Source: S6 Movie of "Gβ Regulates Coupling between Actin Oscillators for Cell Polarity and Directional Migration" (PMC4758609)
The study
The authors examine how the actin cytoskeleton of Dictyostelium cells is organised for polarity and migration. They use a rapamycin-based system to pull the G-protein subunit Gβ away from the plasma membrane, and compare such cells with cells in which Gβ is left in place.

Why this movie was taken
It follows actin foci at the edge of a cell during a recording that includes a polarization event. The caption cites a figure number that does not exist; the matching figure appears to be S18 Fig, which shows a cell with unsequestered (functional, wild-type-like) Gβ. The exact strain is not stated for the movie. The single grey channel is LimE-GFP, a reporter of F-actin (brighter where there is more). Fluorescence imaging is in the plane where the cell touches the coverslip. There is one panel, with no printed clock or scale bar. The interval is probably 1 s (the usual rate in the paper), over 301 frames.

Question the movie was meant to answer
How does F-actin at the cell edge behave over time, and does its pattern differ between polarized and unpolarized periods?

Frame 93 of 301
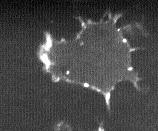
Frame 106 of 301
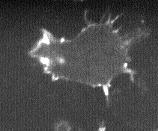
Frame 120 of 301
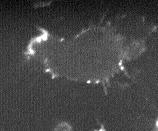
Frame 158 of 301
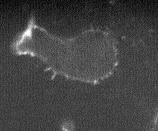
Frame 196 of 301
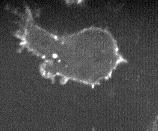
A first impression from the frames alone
Ventral F-actin puncta are absent from the sampled polarized frames and return just before the front fails. Seen: the sampled frames 120-163 show essentially no interior puncta, although edge foci are still clearly detected at frames 120-138. By frame 172 two large, intense puncta sit inside the cell. The notes place the first at about frame 166, before the front splits at about 171. Known: similar short-lived spots in Dictyostelium are linked to WASP/Arp2/3 at clathrin pits or to ventral foci. Inference: the front and the puncta may compete for Arp2/3, actin or activators, so returning puncta could be an early sign of polarity loss. Alternatively, renewed contact with the glass both reveals the puncta and accompanies collapse. There is only one episode, and puncta also nearly vanish around frame 290 without clear polarity.

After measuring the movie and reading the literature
Actin spots pause while a cell is polarized
In one amoeba, during one polarized phase, the brief bright actin spots under the middle of the cell almost stopped appearing and resumed as that phase was ending, a pattern already drawn in a supplementary graph of the source paper.

This is one cell and one polarization event; no other opened movie can test it (0 of 3), and no marker identifies the spots. The cause is untested.

Seen: the cell forms a front on the left, holds it for about 100 s and loses it. Small bright actin spots on its underside keep appearing while the front forms (8 deep births in frames 61-105, 8.8 expected), then almost stop: 1 in frames 106-165 against 9 expected, and that one near the tail margin. They are not wholly absent; a faint central spot at 141-145 was missed by the reader. The low count is unlikely by chance (p about 0.001, window chosen afterwards), but a gap of this length is not (p 0.23). The dimmer cytosol does not hide spots: 332 of 400 scaled injected spots were found. Two bright spots grow in place from frames 166 and 171, before the edge retracts at 172.

Do the spots warn of collapse? Front F-actin, scaled to the cytosol, breaks downward at about frame 158 (156-160), before the first spot; cytosolic LimE starts to recover at 165 (163-167), with it. The spots precede retraction but not the front's decline, so 'early sign' is not supported.

Do front and spots compete? I cannot tell. With one front measure births are unrelated to it (rho 0.18), but with a cytosol-scaled measure and deep spots the relation is negative (rho -0.52; -0.62 with a 10-frame lag), as competition would predict. Births also follow cytosolic LimE (rho 0.54-0.60), which is itself low in polarized cells (S14). Against simple competition, spots keep starting while front F-actin rises to its peak, and the authors find those that form no dimmer (S18C). My preferred inference, at about 45%, is a cell-wide change that lowers foci away from the pole, edge and interior alike. Contact loss or a chance pause remain possible.

The source paper already plots this. S18B follows interior structures in this very cell: three early in polarity, an empty stretch, then two just before polarity ends, matching my tracks with a 100 s offset. The caption calls them most likely endocytic patches and does not mention the pause. Elsewhere, spots of WASP, Arp2/3 and F-actin at clathrin pits are present in the rear half of polarized migrating Dictyostelium (PMC6926487), so polarity does not abolish them in general. What is left is a count and an order of events in a single case.

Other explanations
(1) Competition of front and spots for Arp2/3, actin or activators: about 20%, raised after a check. For: deep births fall as front F-actin rises, more so with a lag (fixed threshold, rho -0.63 at 20 frames; scaled, -0.62 at 10 frames); SCAR, WASP and dDia2 compete for actin in mutants (PMC5800805). Against: 8 of 8.8 expected deep births occur in 61-105, when front F-actin is rising to its maximum; the spots that do form are not dimmer (S18C; the authors use this against competition); fixed-threshold front with all spots gives rho 0.18, p 0.53, no lag. The narrower claim that spots are an early sign of collapse is not supported: front F-actin breaks down at about 158, before the first spot at 166; spots precede only the retraction. (2) Loss of focus or glass contact: about 15%. For: tail detaches and footprint shrinks; no membrane marker. Against: sharp edge at 150-165, spots fade in over 3-5 frames in place. (3) Chance pause: about 15-20%. For: scramble p 0.23, only 4 of 8.0 births in frames 20-60, post hoc window. Against: count p about 0.001. (4) Dim cytosol hiding spots: below 5%; 83% of injected spots found.

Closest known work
Nearest: PMC4758609 (source, opened in passages, S18 viewed): same cell, same event, same spots plotted; differs only in not remarking on the pause or comparing it with front and cytosol. PMC6926487 (opened): WASP/Arp2/3/F-actin spots at clathrin pits lie over the rear half of polarized Dictyostelium, so polarity and spots can coexist; no timing against front collapse in the passages read. PMC5800805 (opened): WASP bursts at clathrin pits, SCAR/WASP/dDia2 compete for actin in mutants; no count through a polarity cycle in the passages read. PMC2851664 (abstract only): ventral actin waves, a different structure. Left as new: only the frame-by-frame count and its order relative to front decline (158), cytosol recovery (165) and retraction (172), in one event.

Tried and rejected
First segmentation failed at frame 131 through a bad background; redone. Raw counts were contaminated by front, tail and neighbour; replaced by isolated tracks. My earlier argument that births are unrelated to the front rested on one measure (rho 0.18); it did not hold with a cytosol-scaled front, lags or deep spots, so it is withdrawn. Whole-movie front correlations are not used because the front region fits only the first front. Peak heights are near saturation, so not used. Searches found no paper timing patches against front collapse, but cover titles and abstracts only.

